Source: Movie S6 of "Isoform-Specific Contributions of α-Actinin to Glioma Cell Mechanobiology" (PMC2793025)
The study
The authors use siRNA to lower either of two non-muscle isoforms of the actin-binding protein α-actinin (α-actinin-1 or α-actinin-4) in cultured U373-MG human glioma cells, and examine cell structure, mechanics and motility, with or without drugs that act on the myosin contractility pathway.

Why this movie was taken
It is one of a set of random-migration recordings that combine α-actinin siRNA with a contractility inhibitor. Here the cells were transfected with α-actinin-1 siRNA (siACTN1; a partial knockdown, about 55% depletion) and exposed to 10 µM ML7, an inhibitor of myosin light chain kinase, added 1 hour before imaging began. The cells sit on collagen-coated tissue culture plastic. Single panel, phase contrast, 10× magnification, no fluorescent marker. Frames were acquired every 15 min for at least 6 hours (28 frames in the file, so about 6.75 h if none were dropped). No clock or scale bar is visible in the first and last frames.

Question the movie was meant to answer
How do α-actinin-1-depleted glioma cells behave and migrate over several hours when myosin light chain kinase is inhibited?

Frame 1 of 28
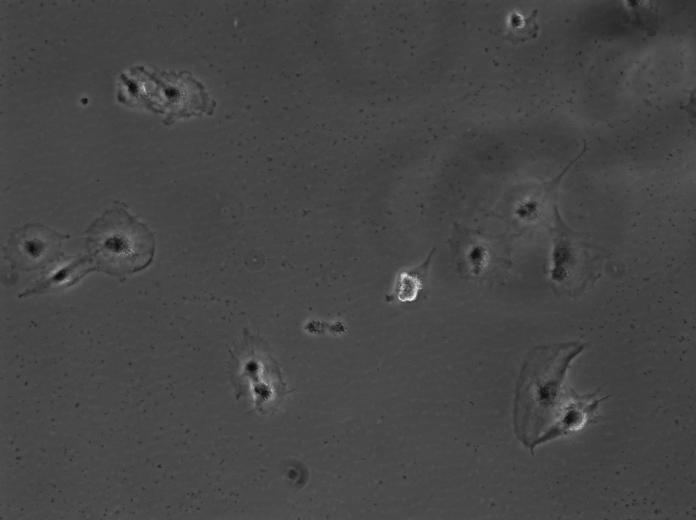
These are U373-MG glioma cells, which normally crawl over collagen by coupling two machines. Actin polymerisation pushes a thin lamella forward, and integrin adhesions anchor it. Behind it, myosin II pulls on actin bundles, drawing the body forward and helping to peel off the rear. α-Actinin crosslinks those bundles and helps tie them to integrins, so it affects how well force reaches the substrate. Here α-actinin-1 is only partly depleted, with α-actinin-4 not targeted, and ML7 has been blocking MLCK for about an hour. Other kinases, notably ROCK, can still phosphorylate the myosin light chain, so contractility is probably reduced rather than abolished. The experiment asks how cells migrate with both crosslinking and pulling weakened.

Most of the sparse cells remain attached and well spread, with faint, thin lamellae around thick, dark granular centres. One at lower right is already polarised: it has a broad convex front and a concave opposite edge drawn between two pointed anchors, a shape suggesting that some cortical tension persists. Others trail thin processes, possibly tails slow to detach. One cell near the centre is rounded and phase-bright but still tethered by processes, so it is poorly spread, retracting or perhaps dying. A single frame cannot show speed, nor separate the drug's effects from the knockdown's.

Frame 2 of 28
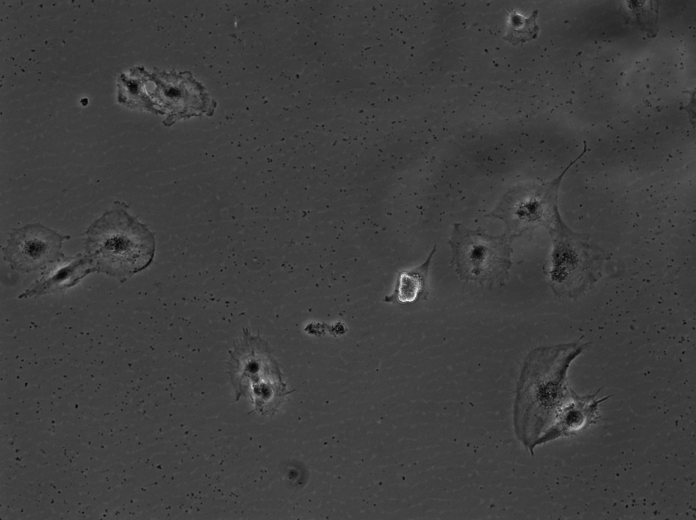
The cells held their positions over these 15 minutes: nuclei, tails and pointed anchors stay almost where they were, so adhesions appear stable and any net crawling is too slow to show in one interval. The sharper margins and granules come from better focus, not from new spreading.

That focus does reveal the architecture. The group of three cells at right has broad, very thin lamellae, and one cell's lower margin bears short spikes, probably filopodia or retraction fibres. The long tail remains anchored at its tip, and its edge continues as a smooth concave arc toward the lower neighbour. Such arcs usually form where an edge under tension spans fixed adhesions, as in the crescent-shaped cell at lower right, so some contractility or membrane tension probably persists under ML7. The phase-bright central cell is still tethered and has neither respread nor detached. One interval cannot show whether this stillness reflects the treatment or these cells' ordinary slow pace.

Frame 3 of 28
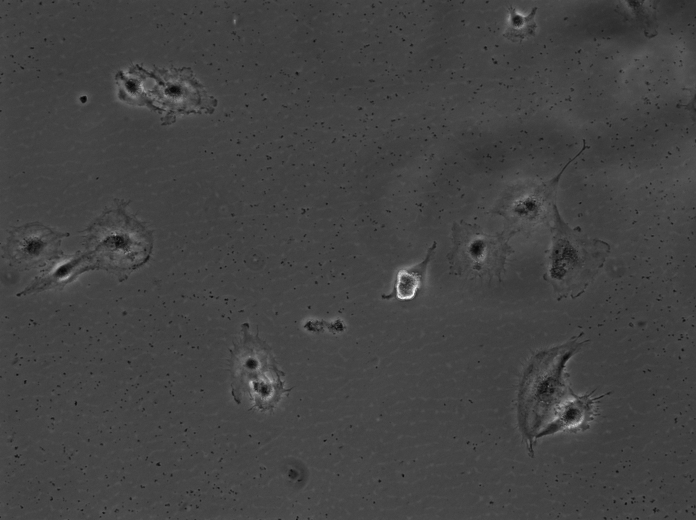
The cells' edges are now visibly remodelling while their bodies stay put, so ML7 has not stopped actin-driven activity at the margin. In the right-hand cell of the group of three, dark, thickened lips have appeared along the outer and lower lamella, where the margin was faint or spiky before. They are probably ruffles, where freshly polymerised actin lifts membrane that is not firmly anchored. Polymerisation at the edge does not itself need myosin II.

The crescent-shaped cell does the opposite. Its convex margin has drawn in slightly and now carries a fringe of fine spikes, with thin strands left at both pointed ends, as expected of retraction fibres still held by adhesions. The convex side I called a front is therefore not advancing now, although its polarity could return. Residual ROCK-driven contractility could pull it in, or weakened adhesion or reduced protrusion could let it recoil.

The phase-bright cell remains tethered, and none of the nuclei has clearly travelled.

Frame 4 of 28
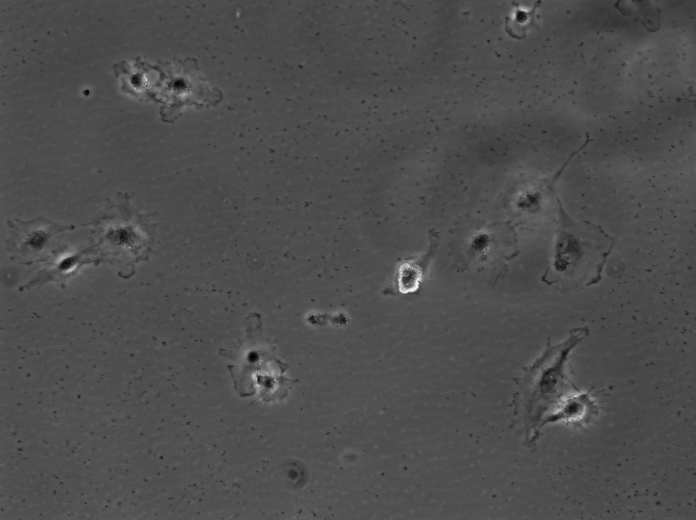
The cells are reorganising their edges across the field: several have replaced spiky margins with smoother, dark-rimmed lobes. In the group of three, the right-hand cell's separate ruffles have joined into an almost continuous rim, and its left neighbour has built a rounded lamella where it bore spikes. Similar lobes appear in the upper-left pair and elsewhere. Sheet-like, probably Arp2/3-driven actin assembly is likely filling in between the spikes. Lower myosin tension could favour this, but so could a shared response to the drug, medium or temperature. The large left-hand cell goes the other way, breaking up its smooth round margin into spikes and one small lobe, so the field is not changing in step.

The crescent-shaped cell has lost its even fringe; its convex margin is now ragged, and a small ruffled fan has opened at its upper tip. That tip is therefore a site of protrusion, not just a passive anchor, and polarity may be shifting toward it.

Debris shifted with the cells, so the apparent movement is mostly stage drift. Nuclei have not clearly translocated, and the phase-bright cell stays tethered: edge activity is not yet becoming crawling.

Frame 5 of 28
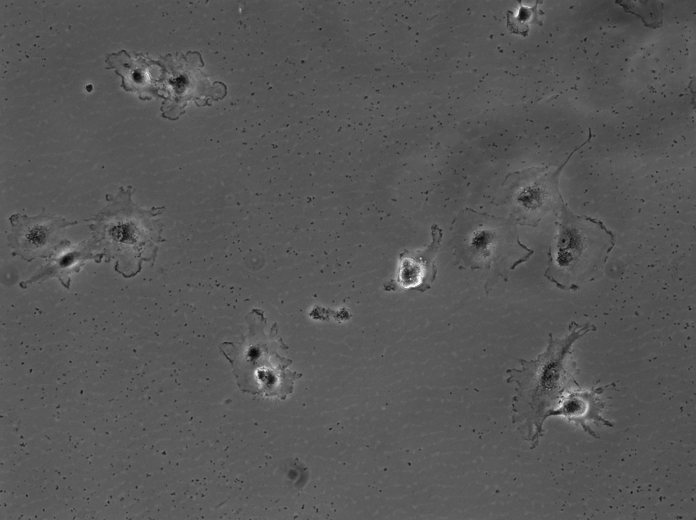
Protrusion is now outward in several directions at once, while the bodies stay put once stage drift is allowed for. The upper-left pair pushes rounded lobes from most of its margin, and the left cell of the group of three has driven a thick, pointed ruffle toward its right-hand neighbour. Actin assembly is evidently outpacing retraction, but with no single dominant front. Weakened contractility could allow this by failing to concentrate tension at a rear, though untreated cells would be needed to show it.

The crescent-shaped cell's convex margin has re-extended into ragged lobes, which weakens my suggestion that polarity was shifting to its upper tip. Its compact neighbour has replaced many fine spikes with fewer, thicker branched arms.

The phase-bright central cell now has thin, dark-edged lamella beside its body and a ruffled loop at its process tip. It can still protrude, so imminent death looks less likely, but its body remains rounded.

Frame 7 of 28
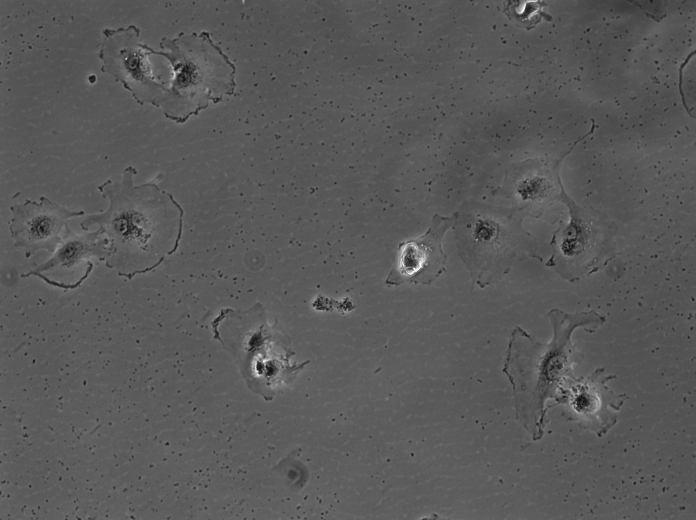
The cells have now consolidated scattered lobes and spikes into broad, continuous lamellae within half an hour, so several have one dominant protrusive sector, unlike the multidirectional activity I stressed last time. The large left-hand cell fills its outer side with a smooth, dark-rimmed arc, its spindle-shaped neighbour opens a fan, and the crescent-shaped cell has rebuilt its convex front. Branched actin probably fills between the spikes as new adhesions hold the sheet flat. Lower myosin tension could make this easier, but without controls that remains a guess.

Nuclei are beginning to shift slightly: the upper-left pair separate, opening a gap between their bodies, and the compact neighbour eases away from the crescent-shaped cell while its halo dims as it flattens. The phase-bright cell widens its lamella until its process reaches the group of three, making death less likely still. That group's right-hand cell, however, has lost much of its dark rim, so its ruffling was transient.

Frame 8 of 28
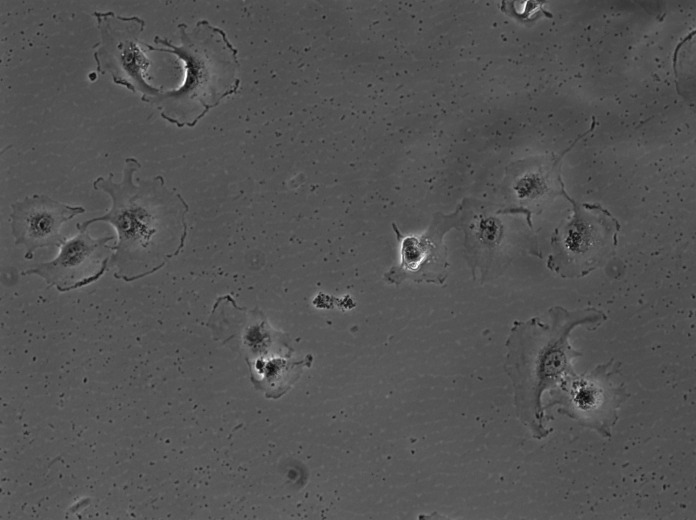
The upper-left pair are now pulling apart, the clearest translocation so far: after allowing for drift, their cell bodies have shifted in opposite directions, while both extend lamella away from each other. Contact persists mainly at the two ends of the enlarged gap. The right cell's inner edge has become a smooth, phase-bright concave arc close to its nucleus, as expected of a thickened edge under tension between anchors. Residual actomyosin contractility, perhaps ROCK-driven, could shape this rear, but pull from the outward lamellae and membrane tension could contribute. This resembles contact inhibition of locomotion, though one pair cannot establish it.

Elsewhere protrusion keeps relocating. The spindle-shaped cell fills out its fan, and the compact cell replaces its arms with sheet. In the group of three, the right-hand cell regains a dark rim along its upper outer margin, so the loss I reported was a pause rather than an end to ruffling, while its left neighbour raises a new ruffle. The phase-bright cell extends a new spike but remains rounded.

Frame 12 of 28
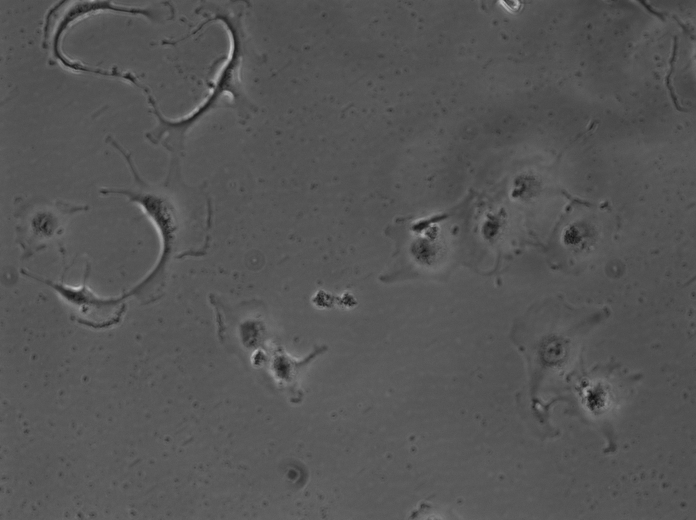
Protrusion has now become crawling on the left side of the field. Over this hour the upper-left pair separate widely, their bodies thinning into crescents around a much larger gap, with a thin cellular bridge still joining them. The large left-hand cell and its spindle-shaped neighbour repeat the pattern: each moves outward behind a lamella while its inner edge becomes a phase-bright concave arc, with granules gathered alongside. Residual actomyosin tension probably shapes these rears, though lamellar traction and membrane tension could help.

Rear release is incomplete: as the large cell moves, its former lobes are left as long, branched processes, and the bridge persists. Weakened contractility could slow detachment, but untreated cells are needed to test that. Its front rim has also broken into segments.

The once-rounded central cell has largely lost its halo and respread, arguing strongly against imminent death. The group of three barely translocates, so motility varies greatly between cells.

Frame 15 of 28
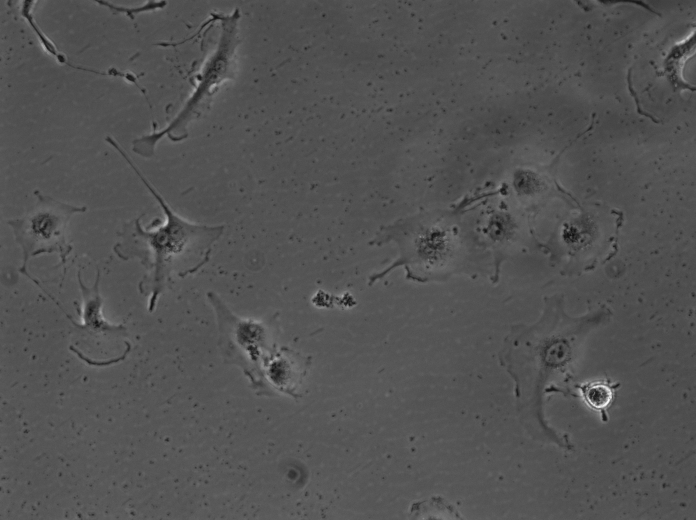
The large left-hand cell has lost its front-rear polarity. Its concave rear pushed out a new lamella as the link to its spindle-shaped neighbour gave way, and it now protrudes on both sides of its nucleus. The right cell of the upper-left pair likewise straightens, losing its bright arc and ruffling from that side. Those rears were therefore reversible states, probably held by tension and contact rather than fixed cortical polarity; weakened contractility could make them easier to lose, but relief from contact could suffice.

Rear release remains slow: the large cell's tail, still anchored at its tip, is drawn straight, and the pair's bridge thins to a beaded thread. The spindle-shaped cell keeps advancing behind its curved front, trailing a fine tail.

The crescent-shaped cell's compact neighbour first draws in to thick arms, then rounds abruptly, leaving short processes. This could be mitotic rounding, which normally uses RhoA/ROCK-driven cortical tension, or detachment or early death; no chromosomes are resolved to decide.

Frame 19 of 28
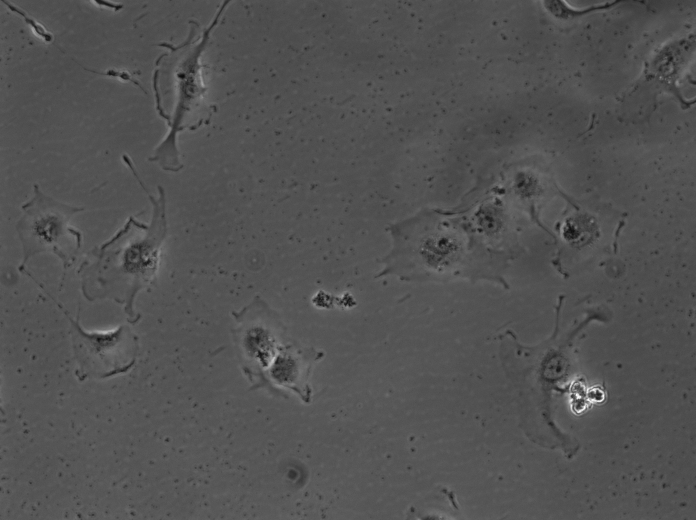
The compact cell that rounded has now split into three comparable phase-bright lobes. It stayed spherical for most of the hour, then changed within one 15-minute interval. Rounding followed by sudden partition fits a three-way division, as happens in aneuploid cancer cells with extra spindle poles; if so, enough ROCK- or citron-driven contractility remains for furrowing under ML7. Apoptotic fragmentation could look the same, and no chromosomes are resolved; respreading of the lobes would favour division.

The large left-hand cell has reversed direction. Its body moves back across the gap it opened, toward its two former neighbours, behind a ruffled lamella that grew from its old concave rear. Its lower process has been taken in, and its upper tail, which held for about half an hour, slips inward and stays attached farther along: rear release here is a slide to a new anchor rather than a clean detachment. The spindle-shaped cell draws its body up behind its front and re-forms a bright concave rear, though its fine tail stays attached. The upper-left pair's bridge has parted, leaving a beaded remnant, and the right cell opens lamellae on both flanks. The crescent-shaped cell narrows its upper lobes into processes as adhesions hold their tips. Detachment is therefore delayed, not blocked.

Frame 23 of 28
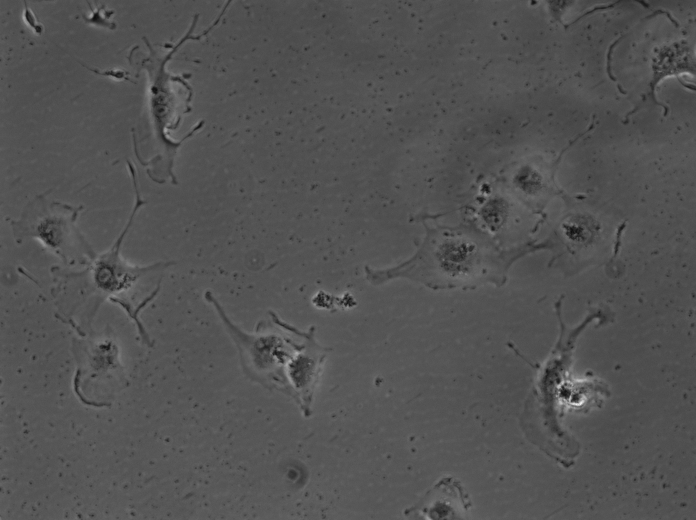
The rounded cell's products are respreading, which favours mitosis over apoptotic fragmentation. Within one interval the bright lobes began to flatten, and they now share a ruffled fan beside the crescent-shaped cell. Integrin adhesion and branched actin are probably rebuilding after division. Two dark granular bodies can be told apart, but overlap could hide a third, and two lobes could also have rejoined, so neither the daughters nor completed cytokinesis can be counted.

The spindle-shaped cell lost its bright concave rear as its fine tail parted, leaving a remnant on the collagen. The arc therefore probably needed tension against that anchor. The large left-hand cell continues its return, its body moving steadily away from an upper tail whose tip has slipped only slightly this hour. The tail stretches thin while new branched arms open on the opposite side, making the cell stellate.

The upper-left pair's right cell also reverses: it drifts back toward where its partner had been, and for about half an hour a bright concave edge forms on its former leading side. By now that edge ruffles again. Front and rear can therefore swap sides in the same cell, consistent with weakened contractility, though controls are needed.

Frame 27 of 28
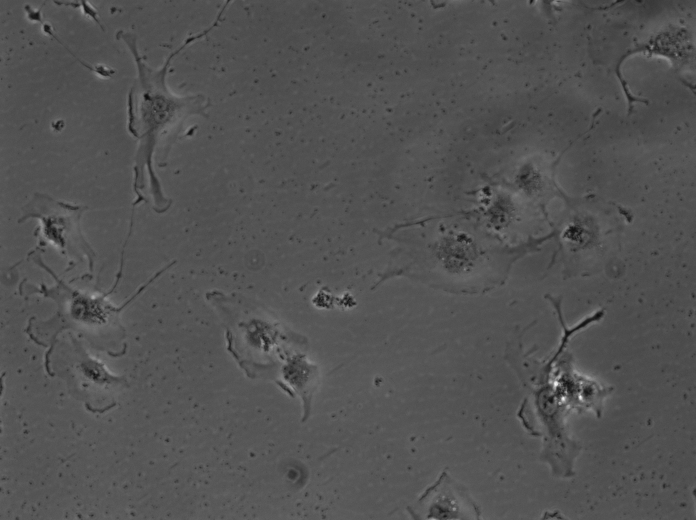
The large left-hand cell has repolarised from its stellate state and now crawls away from its old tail. Its nucleus moved steadily for the first 45 minutes, then slowed, as branched arms on the leading side filled into curved, ruffle-edged lamellae. Its rear meanwhile became a phase-bright concave arc slung between anchored processes, then dimmed although the upper tail never let go. That tail thinned to a thread that now bends near the body, so it probably bears little tension; attachment alone does not maintain the arc. A process of the upper-left pair's right cell has come to lie against the tail's upper end, so that cell may now help hold it.

The crescent-shaped cell, nearly stationary early on, is now crawling too. Its nucleus has slid toward its lower end, past the dividing cell's products, while its two upper processes are drawn into a thick, dark, Y-shaped tail with both tips still held, and a curved ruffle opens on its flank. It has thus turned its long axis into its direction of travel, and again the body moves faster than the rear releases.

In the touching central pair, one cell turned its long narrow process into a ruffling lamella and moved its body that way, so an apparent tail can become a front. The dividing cell's products have flattened into overlapping granular bodies with a shared pointed lamella, further favouring mitosis, although daughters still cannot be counted. The right-hand group's nuclei hardly move.

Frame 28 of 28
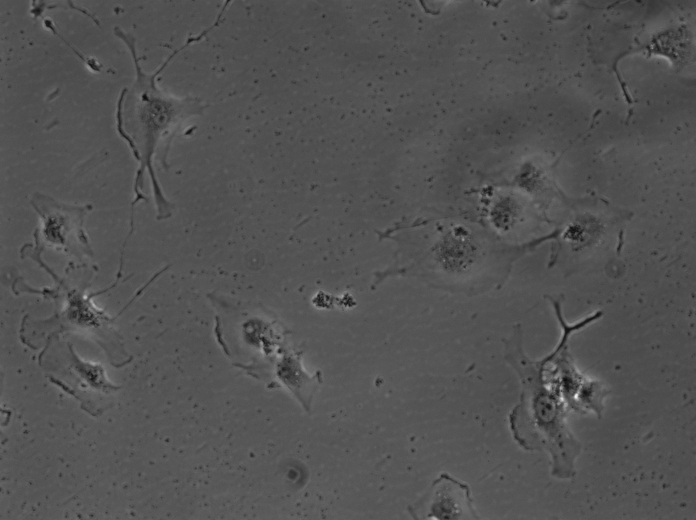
The large left-hand cell shows a short phase-bright concave edge again between the bases of its two trailing processes, as its body eases only slightly further, so the dimming I reported was a pause in this polarity. The upper tail is still attached and still bends near the body. The straight process beside it keeps its tip nearly fixed while its base thins to a thread. Traction from the front lamellae, with residual contractility, is probably drawing the body away from adhesions that have not let go.

The spindle-shaped cell deepens its concave rear behind a broader, dark-rimmed front. It does so without the fine tail it lost earlier, which weakens my idea that its arc needed that anchor; its other edge adhesions, or contact with the large cell, may serve instead. The right cell of the upper-left pair ruffles along the flank that once faced its partner. The crescent-shaped cell keeps sliding away from its Y-shaped tail, still held at both tips. In the central pair a small new ruffle opens beside the tapered lamella. The dividing cell's products stay overlapped and uncounted.

Over the recording, these cells protrude, crawl, reverse, repolarise and probably divide, with variable movement and slow rear release. Attributing any of that to ML7 or α-actinin-1 loss requires matched controls.

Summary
These glioma cells move by assembling actin at the margin, anchoring the new lamella through adhesions, drawing the body forward and releasing the rear. Here the front works readily, while the rear lags. During the first hour, spikes and ruffles remodelled while nuclei stayed nearly still. By 1.75 h, several cells had consolidated broad lamellae, and the upper-left pair was separating around a bright concave rear. By 2.75 h, left-side cells were crawling apart. From about 3.25 h this polarity proved reversible: the large left-hand cell protruded from its former rear and spent the remaining hours travelling back past its starting point, and the upper-left pair's right cell also turned back. The initially rounded, phase-bright central cell had largely respread by 2.75 h and lay flat against the right-hand group by 3.5 h.

Tails and bridges thinned before parting or slipped to new anchors; the large left-hand cell still had anchored threads at 6.75 h. A cell beside the crescent-shaped one rounded by 3.5 h, became three-lobed by 4.5 h and began respreading by 4.75 h, probably after dividing. The crescent-shaped cell crawled late, leaving a Y-shaped tail held at both tips. The right-hand group barely translocated throughout. Residual contractility, perhaps ROCK-driven, probably shaped the concave rears, but tension was not measured.

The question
The movie answers partly. It clearly shows that α-actinin-1-depleted cells under ML7 can still ruffle (frame 4), polarise and separate (frames 8 and 12), crawl and partly release their rears (frames 15–19), reverse (frames 15–23) and repolarise (frames 27–28). Migration varies: left-hand cells and, late on, the crescent-shaped cell travel, while the right-hand group stays nearly in place. Long anchored threads in frames 19 and 28 suggest that rear detachment is slow relative to body movement.

It cannot show whether speed or persistence changed, or which treatment caused any behaviour. The sister recordings help only qualitatively, being single fields of few cells. Control-siRNA cells without drug also polarise with concave rears and crawl, mostly with short tails. Control-siRNA cells under ML7 leave an occasional long thread. Long anchored tails are plentiful with α-actinin-1 siRNA plus the ROCK inhibitor Y27632. The knockdown is incomplete, and MLCK inhibition need not lower total myosin phosphorylation much: in A-431 carcinoma cells ROCK dominates and ML-7 had no significant effect on it [PMC6934852].

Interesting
First, the rounded cell became three comparable lobes within one interval (frame 19), then respread (frames 20–28), with two granular bodies distinguishable. Rounded cells in both control-siRNA recordings, with and without ML7, split into two lobes instead. Three lobes could mean multipolar mitosis, which cancer cells occasionally undergo [PMC2289843], with furrowing despite ML7. I am moderately confident of division, less so of three viable daughters. Labelled histone and centrosomes, followed for longer, would test it.

Second, many cells changed from spiky or compact margins to lobes, then broad lamellae, during the first 1.75 h (frames 4–8). This might be a shared Rac/Arp2/3 response to ML7, or recovery from handling. The sister recording with Y27632 instead of ML7 shows the same early spreading, whereas control cells under ML7 already have broad, dark-rimmed lamellae in their first frame. That makes ML7 alone an unlikely cause and favours recovery from handling, or a joint effect of the knockdown and weakened contractility. Imaging before and after drug or vehicle, with a Rac biosensor or Arp2/3 inhibitor, would distinguish these.

Third, parted bridges and tails left beaded threads (frames 19 and 28). Some material stays on the collagen, but the upper-left bridge's remnant was drawn toward the departed partner's side over the last hour, so it was probably still tethered to that cell's trailing tail. Beads on retraction fibres could resemble migrasomes, which form at fibre tips and branch points and measure about 0.5–3 µm [PMC11473597]. I am confident that threads remain, but speculative about the beads' identity. Paxillin, membrane and tetraspanin-4 imaging, with ML7 washout and single-treatment controls, would test both ideas.

